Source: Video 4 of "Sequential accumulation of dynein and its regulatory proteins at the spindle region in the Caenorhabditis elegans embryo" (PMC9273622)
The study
The authors film fluorescently tagged dynein, its regulators and tubulin in living early C. elegans embryos, and measure where and when each is found in the nuclear/spindle region around nuclear envelope breakdown, with RNAi, drug treatment or injected proteins.

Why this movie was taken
It is a perturbation test. RAN-1, the worm Ran GTPase and a major regulator of nuclear transport, is depleted by RNAi in both embryos. Top row: embryo labelled NUD-2 (NUD-2::mNeonGreen; NUD-2 is the NDEL1/NDE1 ortholog). Bottom row: embryo labelled Tubulin (GFP::TBB-2). Columns, inferred from the frames: left, the tagged protein in grey; middle, the second channel, most likely mCherry::HIS-58 histone marking chromosomes; right, merge (protein green, histone magenta). Spinning-disk confocal; playback 200 × real time. The interval is probably 20 s (given for the related 3D figure), but this is not stated for the movie. No clock is printed. Scale bar 10 µm.

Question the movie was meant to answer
When RAN-1 is depleted, how are NUD-2 and tubulin distributed over time relative to the histone-marked regions and the cytoplasm, and do the two proteins behave alike or differently?

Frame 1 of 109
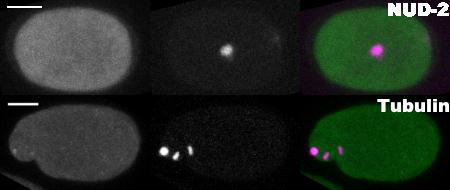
These are two early C. elegans embryos depleted of RAN-1. Normally, chromatin-bound RCC1 generates Ran-GTP, which drives nuclear import, helps rebuild the nuclear envelope and promotes microtubule assembly near chromosomes. In wild-type zygotes the egg and sperm pronuclei swell, meet and lose their permeability barrier, after which centrosomal microtubules build the spindle. Dynein and LIS-1 move centrosomes and pronuclei and serve the spindle; NUD-2 assists dynein mainly at kinetochores and is largely dispensable for positioning in the zygote (PMC5818066). Free tubulin is known to concentrate about twofold in the nuclear region around envelope breakdown, and Ran RNAi affects this (PMC11222656). The test is whether NUD-2 and tubulin still gather around chromatin when Ran is lacking, and whether they behave alike.

At the start neither does so visibly. NUD-2 is spread almost evenly through the cytoplasm, with no enrichment at the bright, compact histone mass near the embryo's centre. That mass lacks a clear surrounding nuclear void, consistent with a small, poorly expanded nucleus. A much fainter histone spot lies at the cortex of one end; it may be sperm chromatin that has not joined the central mass. Tubulin is also mostly diffuse, with a few faint puncta and no obvious spindle or asters. Its embryo carries three histone bodies at one end, one round in a cortical bulge and two bar-like; these may be a polar body and separating meiotic chromosomes, so the two embryos are probably not at the same stage.

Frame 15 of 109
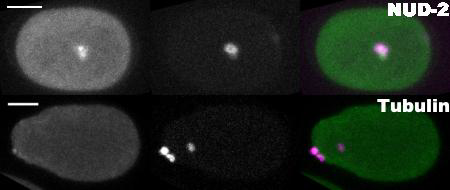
NUD-2 now gathers at the chromatin despite RAN-1 depletion. Through about frame 9 it is slightly depleted there, by roughly a tenth, as if a small nucleus still keeps it out. It equals cytoplasm at frame 10, exceeds it at frame 11 and reaches about twice the cytoplasmic level by frame 15, when brighter clumps partly extend beyond the histone. If frames are 20 s apart, this takes under two minutes. The switch from exclusion to enrichment suggests loss or opening of a nuclear barrier at mitotic entry; in wild-type zygotes NUD-2 likewise enters the nucleus just before envelope breakdown (PMC5818066). NUD-2 is known to bind kinetochores, and the signal beyond the histone could be envelope, centrosome or spindle region; these frames cannot separate them. The fainter cortical histone spot gathers no visible NUD-2.

The tubulin embryo is finishing meiosis II, which supports the earlier reading. One separated chromatin set joins the polar body at the edge, while the other stays inside and rounds up, probably as the oocyte pronucleus. A tubulin focus beside faint histone at the opposite end from frame 8 is probably the sperm centrosome and chromatin; it is gone by frame 15, perhaps out of plane. Tubulin is not enriched around the oocyte chromatin, but this stage is too early for a fair comparison with NUD-2.

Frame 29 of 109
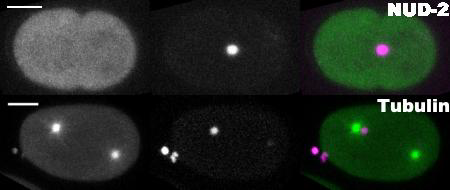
NUD-2 gathers at the chromosomes only for mitosis, then leaves them although they have not separated. Its signal is strongest around frames 20–22, when it saturates the display, weakens from 24 and is nearly gone by 27, about five minutes after onset if frames are 20 s apart. The histone mass stays single and compact while a furrow cuts in at its level by frame 29. Mitotic exit and cytokinesis therefore begin without visible segregation, probably because the spindle is defective. Loss of NUD-2 with chromatin still in focus suggests regulated release, perhaps from kinetochores; NUD-2 also leaves at anaphase in the study's unperturbed embryo.

In the tubulin embryo, the oocyte chromatin migrates to the sperm-derived microtubules. Wispy microtubules appear toward the opposite end at frame 19 and become a radial aster by 23–24, already moving toward the embryo's middle. The chromatin crosses about 11 µm to meet it in frames 23–25, far faster than before; dynein hauling it along astral microtubules is the likely cause. Aster and chromatin then travel together toward the polar-body end, about 20 µm in all for the aster by frame 28, while a second aster appears near the opposite end from frame 27, with faint, probably sperm, histone beside it. Centrosome assembly, separation and chromatin capture thus persist after RAN-1 depletion, but tubulin forms no distinct cloud around the chromatin, whose side next to the aster is hidden by glare. Whether this embryo has entered mitosis remains unclear.

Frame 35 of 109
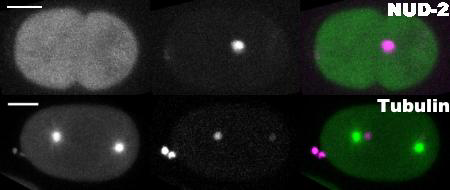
The NUD-2 embryo goes on with cytokinesis around chromosomes that never separated. Its furrow deepens gradually on the flank that was still shallow, while the single histone mass shifts from the furrow plane into the smaller half, probably the future posterior cell. NUD-2 stays absent from this chromatin, supporting a lasting release after mitosis. One daughter therefore seems set to inherit nearly all the visible DNA, although other focal planes are unseen.

In the tubulin embryo, the two centrosomes turn together toward the long axis, their tilt falling from about 25° to 10° while their spacing barely changes. This looks like rotation rather than spindle elongation, and is probably driven by cortical dynein pulling on astral microtubules. The oocyte chromatin moves with the nearer centrosome, and a histone spot beside the other, clearer by frames 34–35, strengthens its identification as sperm chromatin. The pronuclei remain unjoined at opposite asters, with no visible spindle between them. Tubulin intensifies at the centrosomes but still not around either chromatin mass.

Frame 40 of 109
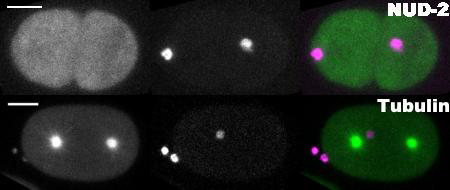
The NUD-2 embryo is completing its division without segregating its DNA. A faint boundary now runs between the two furrow tips, and the unsegregated histone mass lies on the posterior side, with a small lobe protruding by frames 39–40. This could be loosening or a misattached chromosome fragment, but no sister mass separates. NUD-2 does not return to it. The histone body appearing at the anterior edge from frame 36 is probably a polar body drifting into focus, not segregated chromosomes; it too lacks NUD-2 enrichment.

In the tubulin embryo, the centrosomes finish aligning with the long axis, their tilt falling to nearly zero, while their spacing shrinks by roughly a tenth, mainly because the posterior one moves inward. That argues against spindle elongation, though movement in depth could contribute. The anterior aster enlarges, and the oocyte chromatin now sits farther from it, so their coupling looks loose. The sperm chromatin fades, probably out of plane. Centrosomes still nucleate microtubules strongly, but tubulin forms neither a spindle nor a cloud around the chromatin.

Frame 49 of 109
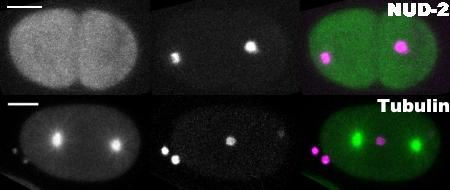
Cortical pulling is probably rocking the tubulin embryo's centrosomes without a stable spindle to restrain them. Both swing across the long axis in opposite directions, so the pair tilts by about 6° one way at frame 42 and about 5–6° the other way by 45–49; the anterior centrosome moves at least as far as the posterior one. Spacing fluctuates by under a tenth, so there is no sustained elongation. The anterior aster stretches across the axis by frames 47–49; in wild-type embryos, pericentriolar material is pulled apart this way around anaphase, so mitotic exit may be near. The oocyte chromatin drifts close to the line between the centrosomes but stays compact, with no tubulin cloud or spindle fibres; tubulin there is no higher than in the surrounding zone between the asters. Faint histone returns beyond the posterior centrosome near the cortex, probably sperm chromatin still unjoined with the oocyte chromatin.

The NUD-2 embryo keeps its posterior chromatin as one compact mass. Its anterior histone body moves about 3 µm inward from the edge, so my polar-body reading is less secure: it could be a polar body on the surface or unincorporated chromatin inside the cell. Neither mass regains NUD-2.

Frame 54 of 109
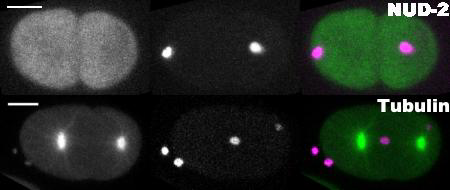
The tubulin embryo now begins cytokinesis without having built a visible spindle. Shallow indentations appear by frames 53–54, roughly midway between the asters and near the oocyte chromatin, which stays a single mass. In other C. elegans work, separated asters can position a furrow without a spindle midzone, and that probably happens here. The anterior aster stays stretched across the axis, and long astral fibres extend toward the cortex by frame 54. Both centrosomes and the oocyte chromatin shift about 1.5 µm posteriorly, with spacing almost unchanged, so this is not anaphase. Sperm chromatin remains separate near the posterior cortex.

The furrow indicates that this embryo has gone through mitosis, which strengthens the comparison. NUD-2 peaked seven to nine frames before its embryo's furrow was clear; tubulin showed no chromatin cloud at the comparable time, around frames 45–47.

In the NUD-2 embryo, the anterior histone body returns about 2 µm to the edge, making a polar body more likely again. Neither mass regains NUD-2.

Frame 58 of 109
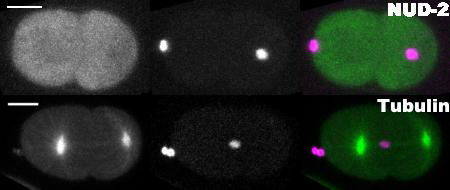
The posterior centrosome of the tubulin embryo is pulled toward the posterior cortex, leaving the chromosomes behind. It moves outward by almost 2 µm over these frames while the anterior one stays at nearly the same axial position, so their spacing grows by about a tenth. The oocyte chromatin remains one compact mass, so this resembles late-mitotic centrosome separation uncoupled from segregation. The posterior aster also stretches across the axis and fades, and curved microtubules line the nearby cortex by frame 58. Cortical dynein pulling apart pericentriolar material would explain this, with posterior force stronger, as known in wild type. The furrow deepens modestly, and tubulin still forms no chromatin cloud; faint fibres between the asters do not amount to a clear spindle.

In the NUD-2 embryo, the chromatin now keeps NUD-2 out again: the signal at the histone mass falls about 15% below the nearby cytoplasm, having been level with it after the first release. This suggests that a small nucleus with some barrier has re-formed, slowly, although no envelope marker confirms it. The mass moves about 2.5 µm deeper into its cell and its small lobe disappears, arguing against fragmentation. The boundary between the cells becomes less distinct, perhaps from cell contact, a focal shift or incipient furrow regression.

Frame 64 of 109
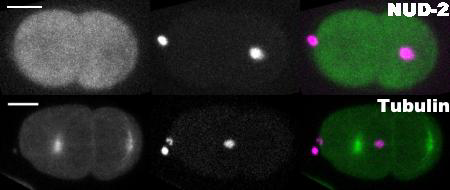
The tubulin embryo now divides in two around chromatin that never separated. The furrow deepens through frames 59–61, and by 62 a continuous boundary spans the embryo in this plane. The oocyte chromatin, still one compact mass, shifts almost 2 µm anteriorly and ends up wholly in the anterior cell. The sperm chromatin is not visible, but was last seen near the posterior cortex, so each daughter may receive one parental genome.

The posterior aster flattens into a thin band along the cortex and the anterior aster shrinks and dims, while their spacing grows by another tenth. This fits cortical pulling on dispersing pericentriolar material as mitosis ends. Tubulin still gathers at centrosomes, not chromatin.

In the NUD-2 embryo, the anterior histone body now sits at or just outside the surface, strengthening the polar-body reading. The posterior mass enlarges slightly at most and NUD-2 stays away. Both furrow notches persist, so there is no clear regression.

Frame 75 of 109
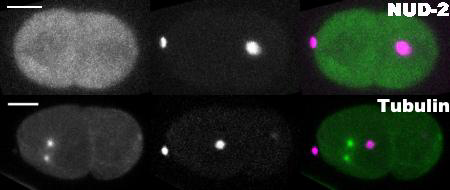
The anterior cell's centrosome in the tubulin embryo now divides into two, so the centrosome cycle continues although the DNA never segregated. Its broad aster shrinks, resolves into two foci by about frame 70, and these move from about 2.5 to 5 µm apart by frame 75, mostly after frame 71. This is probably daughter centriole pairs separating on mitotic exit, aided by dynein; in wild type they migrate around the reforming nucleus. Here they stay about 7 and 9 µm from the oocyte chromatin, suggesting weak nuclear attachment. The chromatin rounds up and moves anteriorly with them by about 3 µm, still without tubulin enrichment.

The posterior aster's cortical band almost vanishes, consistent with aster disassembly. Faint histone inside the posterior cell from frame 66, probably sperm chromatin, supports each daughter inheriting one parental genome.

The NUD-2 embryo's posterior chromatin swells slightly, to about 4 µm across, and still excludes NUD-2 by about a tenth, as a small re-formed nucleus would. Its notches become shallower, either because the daughters flatten together or because the furrow partly relaxes.

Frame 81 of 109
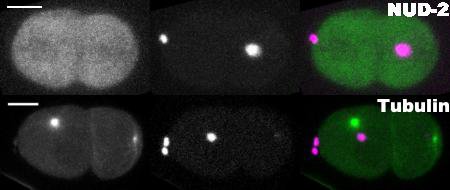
The anterior cell of the tubulin embryo is probably maturing its centrosomes for a second mitosis. One daughter centrosome grows markedly larger and brighter, though better focus may contribute. Its partner is about 7.5 µm away at frame 78, dims at 79 and is lost by 80, probably leaving the plane as the pair separates and turns. The visible centrosome moves about 7 µm toward one flank. The oocyte chromatin follows by nearly 4 µm and stays some 5–6 µm from it, so their coupling may be less weak than I suggested. Tubulin still does not enrich there.

In the posterior cell, a tubulin focus and band return at the cortex from frame 77. I called this aster disassembled; it more likely dimmed, perhaps through focus, and is now regrowing. A second histone body at the anterior edge is probably the other polar body.

The NUD-2 embryo's chromatin stretches briefly, then rounds up without regaining NUD-2. Its notches are clear again, arguing against furrow regression.

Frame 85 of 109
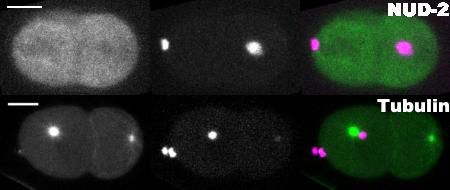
The tubulin embryo's anterior cell continues maturing its visible centrosome, probably preparing for a second mitosis. The aster enlarges and brightens while the centrosome moves back about 3 µm toward the midline and the oocyte chromatin moves less than 1 µm, so their separation in this plane falls from about 5.5 to 3 µm. Dynein on the chromatin surface may draw the two together, although rotation of the unseen centrosome pair could also do this. The chromatin looks slightly more compact, possibly condensing, but tubulin still forms no cloud around it.

The posterior cell seems to follow a similar course. Its cortical tubulin band contracts into a compact focus with short rays by frames 84–85 and shifts about 1 µm inward, supporting aster regrowth. Sperm chromatin appears as a faint ring at frame 83 and a small spot at 85, which hints at condensation, but the signal is near noise.

In the NUD-2 embryo, the posterior chromatin stays single and still excludes NUD-2, about 15% below the surrounding cytoplasm, so the nucleus-like barrier persists. NUD-2 is also faintly depleted in broader zones in the middle of both cells, which chromatin cannot explain.

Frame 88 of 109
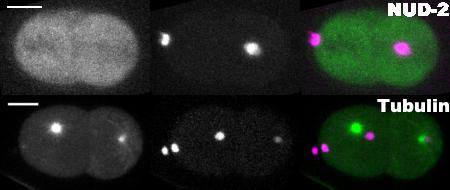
The anterior cell of the tubulin embryo still does not hold its centrosome and chromosomes together. The oocyte chromatin nears the large aster until frame 86, then moves over 2 µm toward the cell boundary while the centrosome shifts slightly the other way, widening the gap from just under 3 to about 5 µm. This weakens my suggestion that dynein was drawing them together; the unseen partner centrosome may be pulling the chromatin, or the pair may be rotating. At the anterior surface, one polar body begins to sink into the cell: its histone and a small tubulin dot lie at the edge at frame 86 and about 2 µm inside by 88.

In the posterior cell, the centrosome leaves the cortex, moving inward by over 3 µm, fastest between frames 87 and 88, as long curved microtubules become visible. It passes the nearly stationary sperm chromatin, suggesting loose coupling there too. That chromatin brightens, through condensation or better focus, as the cell boundary fades, so a focal shift is plausible. Neither mass gains a tubulin cloud or visible spindle.

The NUD-2 embryo shows no clear change: its chromatin stays single and still excludes NUD-2, with no sign of a second recruitment yet.

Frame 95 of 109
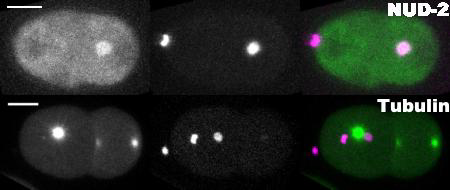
The NUD-2 embryo's posterior cell recruits NUD-2 to its unsegregated chromatin a second time, so the release after the first mitosis was reversible and probably follows the cell cycle. NUD-2 exclusion disappears at frame 89, enrichment begins at 90, and the signal is about 1.5 times cytoplasm by 93 and 1.7 times by 95. The histone mass shrinks slightly by frame 90, from about 3.9 to 3.65 µm across, as condensing chromatin would. Exclusion giving way to enrichment, as in the first round, fits loss of a nuclear barrier at mitotic entry, though kinetochore binding and entry into a nuclear region remain indistinguishable.

The tubulin embryo's posterior cell now shows both centrosomes: one travels about 8 µm to the cell boundary, mostly by frame 91, and a second emerges at the posterior cortex and brightens. The sperm chromatin fades, and no spindle links them.

In the anterior cell, the sinking polar body moves over 6 µm further inward, fastest at frames 94–95, toward the aster, carrying its tubulin dot with it. It was outside the membrane earlier, so it is probably being engulfed; blastomeres of the anterior (AB) lineage normally engulf the second polar body, about 5 min after the four-cell stage (PMC11581207). Failed extrusion is less likely. The oocyte chromatin also approaches the aster, to about 3.5 µm. Neither mass gains a NUD-2-like tubulin cloud.

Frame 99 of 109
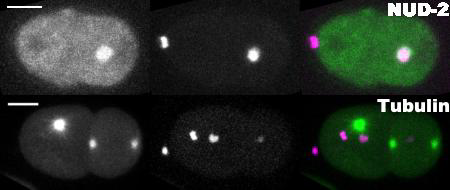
The NUD-2 embryo's posterior cell keeps loading NUD-2 around its unsegregated chromatin. The signal plateaus at about 1.9 times cytoplasm by frames 96–97, near the display ceiling, and extends beyond the histone, slightly more on one side, echoing the off-histone signal of the first mitosis. Blur from so bright a signal exaggerates this halo, but its bias to one side suggests that NUD-2 also occupies a spindle-like region, envelope remnant or centrosome, not kinetochores alone.

In the tubulin embryo's posterior cell, the boundary centrosome sharpens and brightens, while the cortical one flickers, probably through focus. The sperm chromatin reappears between them, so its fading was probably focal too. Yet no visible fibres join the three, despite a spindle-like layout about 14 µm long.

In the anterior cell, the oocyte chromatin stretches at frame 97 and becomes lobed by 99, perhaps as condensed chromosomes are tugged. The aster moves back and forth by about 2 µm without either histone mass following, so the engulfed polar body is not rigidly tied to it. Tubulin still forms no NUD-2-like cloud; the faint dot at the polar body was already there outside the cell, so it is polar-body tubulin or channel bleed-through.

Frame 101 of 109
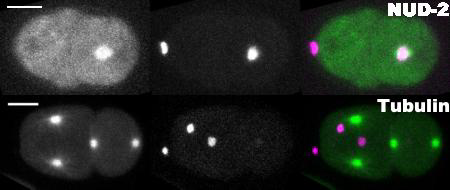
The tubulin embryo's anterior cell now shows two centrosomes on opposite flanks, with the unsegregated oocyte chromatin nearly midway between them but no spindle linking them. The partner lost at frame 80 returns as haze at frame 100 and a sharp aster at 101, about 14 µm from the first. This abrupt appearance is probably rotation or refocusing, not new assembly. The anterior pair lies across the embryo and the posterior pair along it, matching the wild-type two-cell pattern, so cortical positioning apparently persists without normal RAN-1. Both anterior asters are flattened across the line joining them, suggesting cortical pulling late in mitosis.

The oocyte chromatin rounds up again, so its lobing was transient. The engulfed polar body shifts about 2.5 µm alongside the nearer aster, so microtubule transport of its phagosome is possible. Neither gains a tubulin cloud.

NUD-2 remains strong around its unsegregated chromatin and beyond it on one side, with no release yet.

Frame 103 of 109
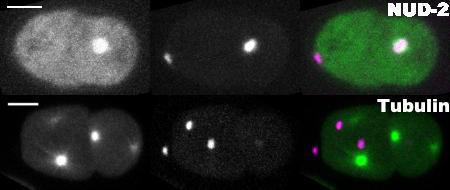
The tubulin embryo's centrosomes keep swinging as if no spindle joined them to the chromosomes. In the posterior cell, the boundary centrosome moves about 2.5 µm toward one flank and the cortical one almost 2 µm toward the other, tilting the pair by roughly 15–20° with spacing nearly unchanged, so this is rotation rather than anaphase. Cortical dynein probably drives it. The cortical aster dims to a small fan of fibres, through focus or dispersal.

In the anterior cell, the aster that had stayed in view since frame 81 fades to haze within one frame, most likely leaving the plane. The one that reappeared at frame 101 stays bright, rounds up, extends long fibres and comes inward, so the late-mitotic flattening I suggested is not secure. The gap between this reappeared aster and the oocyte chromatin falls from about 7 to 5 µm, still without a tubulin cloud.

NUD-2 stays on its unsegregated chromatin, which moves over 2 µm sideways. The one-sided extension rounds into a more even halo, so NUD-2 probably surrounds the mass, and a fixed centrosomal pool alone looks less likely.

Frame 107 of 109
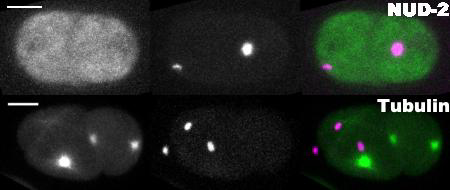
The NUD-2 embryo's posterior cell now releases NUD-2 from its chromatin a second time, again without separating the DNA. The signal weakens at frame 104, is clearly reduced at 105 and is indistinguishable from cytoplasm by 106–107, while the histone mass stays bright, single and becomes rounder, so defocus cannot explain the loss. NUD-2 stayed about 16 frames, much like the first round (about five minutes if frames are 20 s apart). A repeated, similarly timed cycle suggests that mitotic entry and exit control binding despite RAN-1 depletion. The chromatin-associated signal and surrounding halo fade together, so they may share one release mechanism. No second furrow is visible yet.

In the tubulin embryo's posterior cell, the centrosome pair rocks rather than settling: its tilt falls from about 16° to nearly zero at frame 105, returns to about 14° at 106 and is 9° at 107, with spacing nearly unchanged. The boundary centrosome dims as the cortical one brightens, probably through focus. The anterior aster stays about 5 µm from the oocyte chromatin, still without a spindle or NUD-2-like tubulin cloud.

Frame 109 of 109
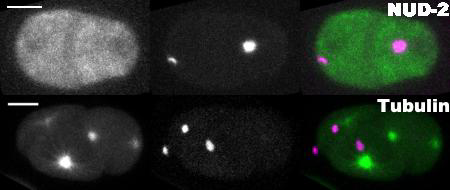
The NUD-2 embryo's posterior cell stays out of its NUD-2-bound state, supporting true mitotic exit rather than flicker. NUD-2 remains at about cytoplasmic level, not yet clearly excluded, while the bright histone mass keeps its size of about 3.6 µm without splitting. That cell narrows and its flank becomes concave by frame 109. This may be cortical contraction or an early second furrow, but the movie ends too soon to tell.

In the tubulin embryo, the cortical centrosome vanishes at frame 108 and partly returns at 109, so focus is the likelier cause. A small anterior notch lies between the two anterior asters; it could be an incipient furrow or a dent beside the polar body. The oocyte chromatin stays single, 5–6 µm from the aster, without a spindle.

Thus, with RAN-1 depleted, NUD-2 twice gathers at chromatin and leaves, and is excluded from it in between, whereas tubulin collects at centrosomes and never forms a visible chromatin cloud. Their accumulation is therefore separable. Ran RNAi is known to affect tubulin concentration in C. elegans mitotic embryos (PMC11222656), so tubulin's is probably the more Ran-dependent; matched controls are needed to confirm this.

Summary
Chromatin-generated Ran-GTP normally supports nuclear import and microtubule assembly near chromosomes, while dynein moves centrosomes and serves the spindle; NUD-2 assists it mainly at kinetochores in the zygote (PMC5818066). Times assume 20 s per frame. With RAN-1 depleted, one compact histone mass first slightly excluded NUD-2, then gathered it from frame 11 (about 3.5 min), most strongly at frames 20–22, and lost it by 27–28 (9 min). A furrow then divided the embryo, but the DNA never separated. A fainter histone spot at the posterior cortex, possibly unjoined sperm chromatin, gathered none. In the posterior cell, the chromatin excluded NUD-2 again from about frame 54, by 10–15%, then regained it at frames 90–105 (30–35 min) and released it again, still without segregation.

The tubulin embryo started earlier, finishing meiosis II by about frame 15 (5 min). Oocyte chromatin ran about 11 µm to the sperm aster by frame 25 and travelled with it anteriorly. Two asters stood apart by frame 29, aligned with the long axis by 40 and were followed by a furrow from 53–54 (18 min). Oocyte and probable sperm chromatin stayed apart and ended in different cells. The anterior centrosome split by about frame 70, and centrosomes grew again, but no clear spindle formed. Cytoplasmic and centrosomal cycles therefore continued without chromosome segregation.

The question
The two proteins behave differently. NUD-2 rises above cytoplasmic level at chromatin and in a surrounding halo (frames 11–27 and 90–105; strong at 20 and 99), returns to it (29, 107), and drops below it between mitoses (54–88). Tubulin concentrates at centrosomes and shows no chromatin cloud around its first division (45–54; see 49) or later (99, 109); away from aster glare it stays within about 5% of the local level or falls below it. NUD-2 accumulation therefore persists when RAN-1 is depleted, whereas tubulin accumulation is not detected.

The movie answers the descriptive question clearly for these two embryos, but the mechanism only partly. It holds no control; the study's Movie S1 supplies one for NUD-2, where large nuclei exclude it to 0.6–0.7 of cytoplasm, fill with it around envelope breakdown and lose it at anaphase. There is no envelope marker, staging relies on furrows, bright asters could hide weak tubulin enrichment, NUD-2 saturates the display at its peak, and residual RAN-1 is unknown.

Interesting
1. The anterior cell of the NUD-2 embryo, which has no confirmed internal chromatin after division, never forms a NUD-2 patch, so NUD-2 may need chromatin or kinetochores to gather. The faint posterior histone spot forms none either, so chromatin alone may not suffice, unless that spot is out of focus. Confidence is low to moderate, because only one plane is seen. Test: 3D imaging with a kinetochore marker, plus kinetochore depletion.

2. NUD-2's two arrivals lie 79 frames apart (26 min at 20 s), against about 17 min to the anterior cell in the unperturbed NUD-2 embryo if Movie S1 runs at 10 s per frame. Yet each stay on chromatin lasts 5–6 min, close to the roughly 6 min in that embryo. The delay thus seems to lie between mitoses, not within them, arguing against a strong checkpoint arrest; poor nuclear rebuilding or low DNA content may explain it. Confidence is low to moderate, because intervals are inferred and cells differ. Test: time cycles with envelope and cyclin B markers, with and without checkpoint genes.

3. In the tubulin embryo, a polar body lies at or outside the surface until frame 86, then sinks in with its tubulin dot and is 5–8 µm deep by frames 94–97, remaining inside at 109. It is probably engulfed; AB-lineage blastomeres normally take up the second polar body, about 5 min after the four-cell stage (PMC11581207), so here it happens at an earlier cell number. Confidence is moderate. Test: membrane-labelled 3D imaging from meiosis onward.

